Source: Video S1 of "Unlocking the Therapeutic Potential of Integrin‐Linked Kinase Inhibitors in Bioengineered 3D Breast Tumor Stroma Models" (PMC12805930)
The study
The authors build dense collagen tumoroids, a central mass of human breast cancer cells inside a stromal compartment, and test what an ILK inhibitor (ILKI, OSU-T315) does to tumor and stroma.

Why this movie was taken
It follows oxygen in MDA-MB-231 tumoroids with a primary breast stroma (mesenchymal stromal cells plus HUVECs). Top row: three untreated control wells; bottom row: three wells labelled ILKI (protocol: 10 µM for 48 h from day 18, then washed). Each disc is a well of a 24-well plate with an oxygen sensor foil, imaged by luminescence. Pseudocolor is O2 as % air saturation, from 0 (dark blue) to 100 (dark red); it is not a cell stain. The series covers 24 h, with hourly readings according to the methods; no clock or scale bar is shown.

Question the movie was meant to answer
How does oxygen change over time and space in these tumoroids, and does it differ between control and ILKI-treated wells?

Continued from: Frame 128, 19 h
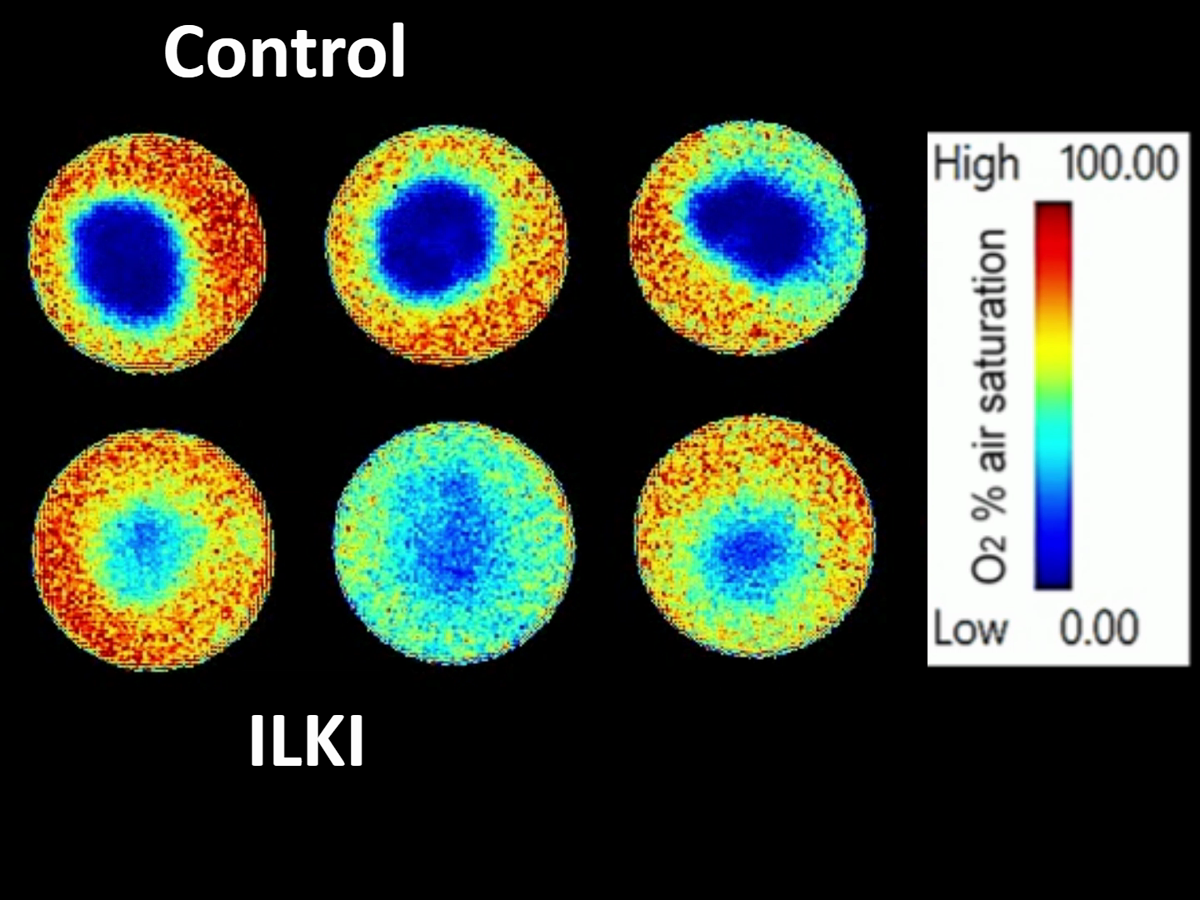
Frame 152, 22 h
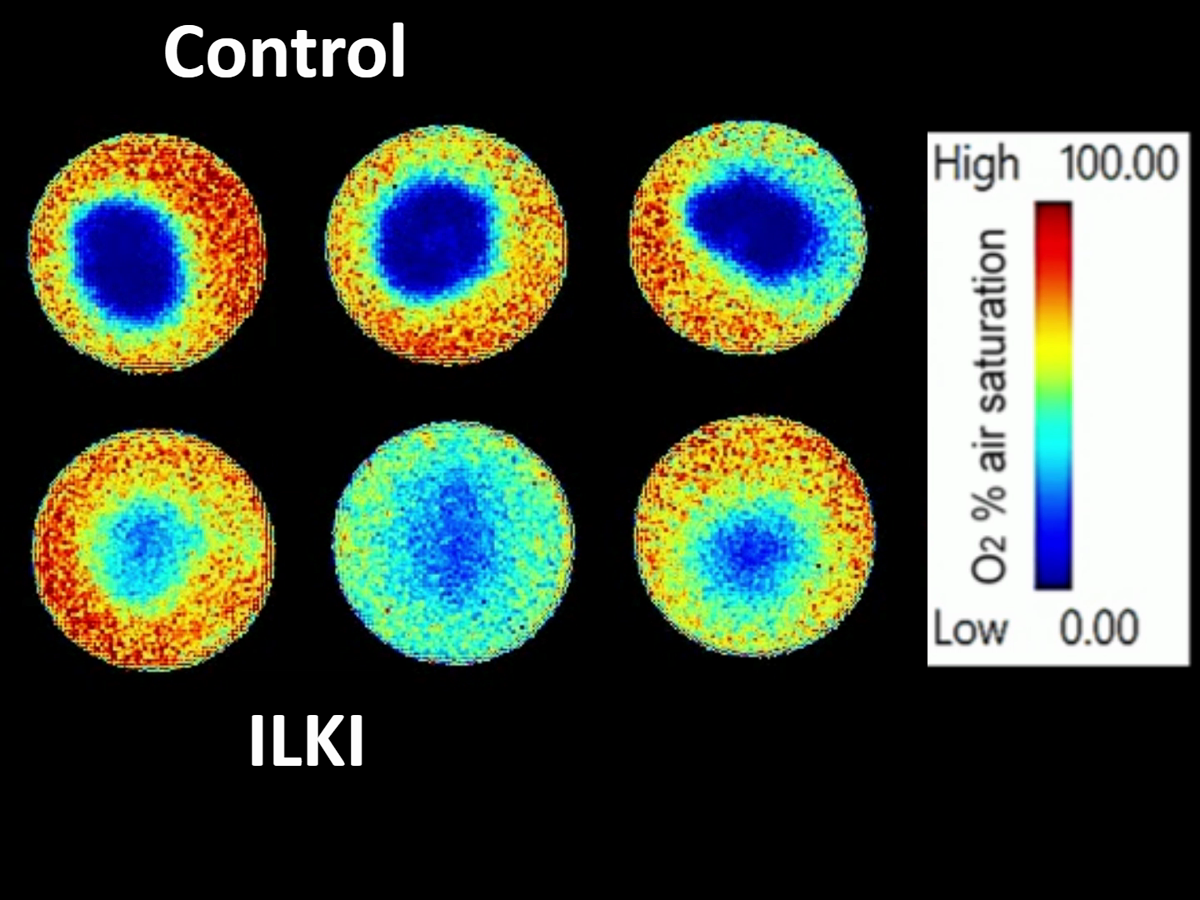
The outer ILKI tumoroids keep drawing oxygen down, but more slowly. The first and third centres each lose about 2 points over these three hours, falling steadily through the readings to about 28% and 19% air saturation, roughly half the pace or less of the previous interval. The middle one holds at 23%. The strengthening I described at 19 h has therefore slowed without stopping, which fits either a gradual rise in respiration nearing its end or a sink settling toward balance.

The control tissue stays at about 0.5–2% with fixed borders, and its surround changes by less than a point. The treated cells are still respiring, since without uptake diffusion would refill their dips. Around the control tissue, oxygen still falls much more steeply than around the treated tissue. Steeper gradients generally mean a larger inward flux, so total uptake probably still differs even though the centre values have moved closer. Tissue sitting farther from the foil would also blur the treated edges, and the map still can't separate cell loss from lower respiration per cell.

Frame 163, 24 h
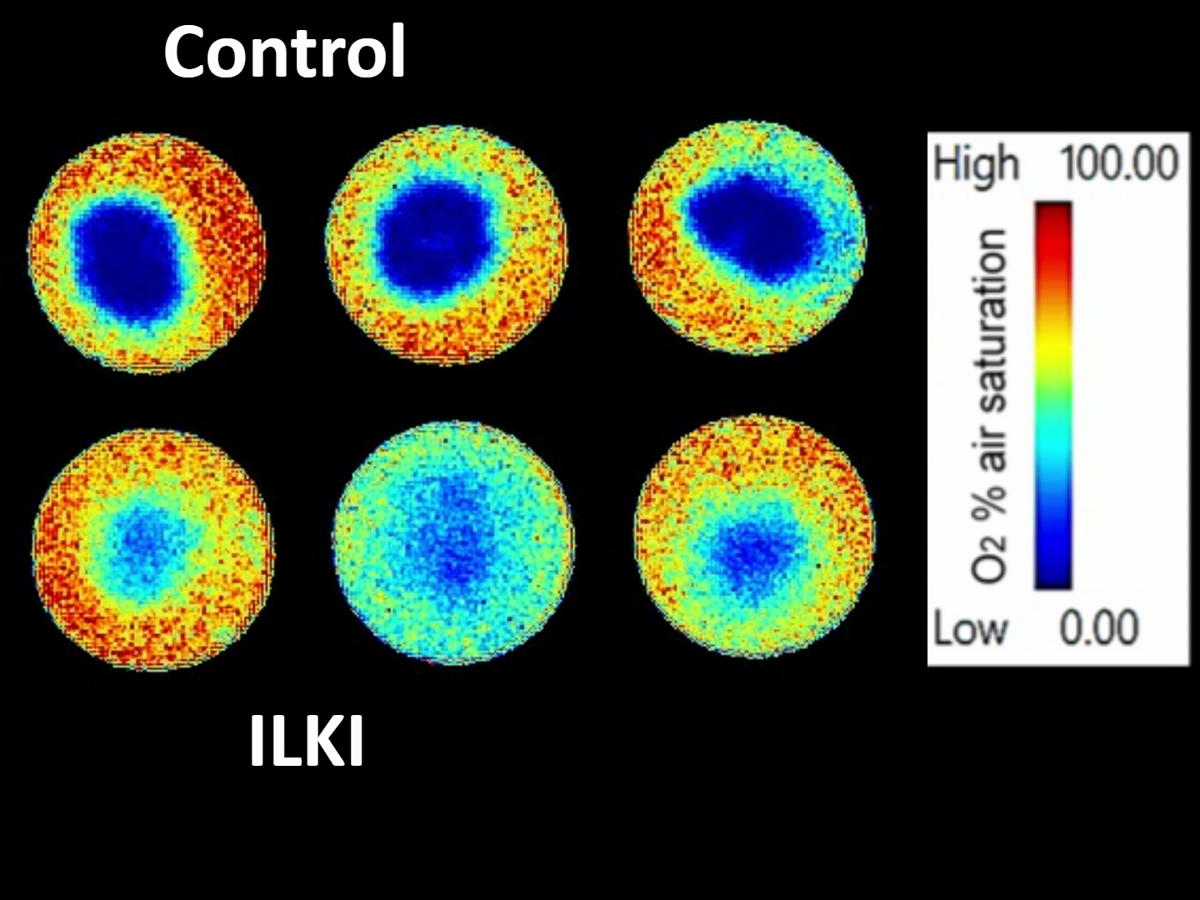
The ILKI tumoroids end the day still respiring and drawing oxygen down slightly further. The third well's low centre is a little broader and near 18% air saturation, the first is near 27%, and the middle one slips to about 21%. Each step is only 1–2 points, but in the outer two wells it continues a nearly unbroken decline since 12 h of about 1 point per hour. Their surrounds have lost only a third of a point or so per hour over the same time, much like the controls' surrounds, so the extra deepening is centred on the cell mass. The middle well's decline is far slower.

The control tumoroids keep their centres at about 0.5–2% behind steep, nearly fixed borders, so their cells still match uptake to diffusive supply. Over 24 h, then, control tissue emptied its surroundings within about 5 h, whereas treated tissue drew down slowly and incompletely. Treatment probably reduced total oxygen demand, through cell loss, lower respiration per cell or both; viable-cell counts would be needed to separate them. The oxygen map also can't show that ILK is the target responsible, because OSU-T315 has ILK-independent effects in other cell types (PMC6157143, PMC5000734).

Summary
Each tumoroid is an avascular tissue of cancer cells in collagen, surrounded by mesenchymal stromal and endothelial cells. Oxygen reaches it by diffusion from the medium while mitochondria consume it, so the foil beneath reports the balance between supply and respiration. At 0 h five wells were well oxygenated, with only broad dips to about 71–82% air saturation in the controls; the middle ILKI well already read near 50%.

By 2 h control tissue was outpacing supply, with centres near 35–50% and foci near 20–30% in the first well. By 5 h the centres had reached about 2–4%, and from 9 h they stayed at about 0.5–3% behind nearly fixed borders, where uptake probably matched inward diffusion. The surrounding stroma lost oxygen mostly in the first 5–9 h, then by about 0.3 points per hour to the end.

ILKI-treated tissue kept respiring but drew oxygen down slowly, to roughly 38%, 25% and 30% in the first, middle and third wells by 12 h and about 27%, 21% and 18% by 24 h. Its shallower dips suggest lower total demand.

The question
The movie answers this partly. It is clear on time and space: oxygen falls mainly over a central zone about half the well's width, within about 5 h in controls (2 and 5 h frames) and gradually over the whole day in ILKI wells. That zone fits the cancer mass, cast at 96-well size inside a 24-well stroma in related tumoroids (PMC11985085). The groups also differ visibly: at 12 h all three controls are near-anoxic with steep borders, while no ILKI well is, and 24 h still shows this, though the gap has narrowed.

The cause remains open. Cell loss, lower respiration per cell or altered tissue geometry could each explain it. In related tumoroids under other treatments, higher oxygen went with lower viability (PMC12801187), which makes cell loss plausible without showing it here. Nor does the map show that ILK is the target, since OSU-T315 also acts independently of ILK in other cells (PMC6157143). Only three wells represent each group, and the middle ILKI well may carry an offset. The movie holds only 15 distinct readings, so its times assume even spacing over 24 h. In Video S2 the treated wells start more depleted than their controls, yet end with slightly more oxygen at the centre and clearly more around it, so speed of early drawdown alone is not a dependable sign of drug effect.

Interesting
Control tissue begins depletion at discrete foci at 2 h, clearest in the first and third wells, which later merge. These could be denser or more active cell clusters, or spots closer to the foil. The foci are clear; their cause is uncertain. Confocal depth imaging with cell-type and viability markers, registered to the oxygen map, would test this.

The outer two treated tissues keep lowering oxygen after 12 h, by about 1 point per hour at the centre, without their dips widening; the middle one falls about a third as fast. The stroma of control and treated wells also declines slowly, so part of this may be shared growth, slow equilibration or drift, with respiratory recovery or regrowth added in the two wells. I am confident in the trend, much less in its cause. Longer recording with DNA content, proliferation labelling, cell-free foil wells and continued-drug wells would help.

Treated tissue has more graded oxygen borders than control tissue: the middle half of the oxygen step spans about 2–2.5 mm rather than 1.5–2 mm, taking a standard well width. A weaker sink could explain this, but so could looser tissue or a larger distance from the foil, since ILK links adhesion to actin. The difference is clear, a structural cause speculative. Collagen imaging, thickness measurements and diffusion modelling could separate these.

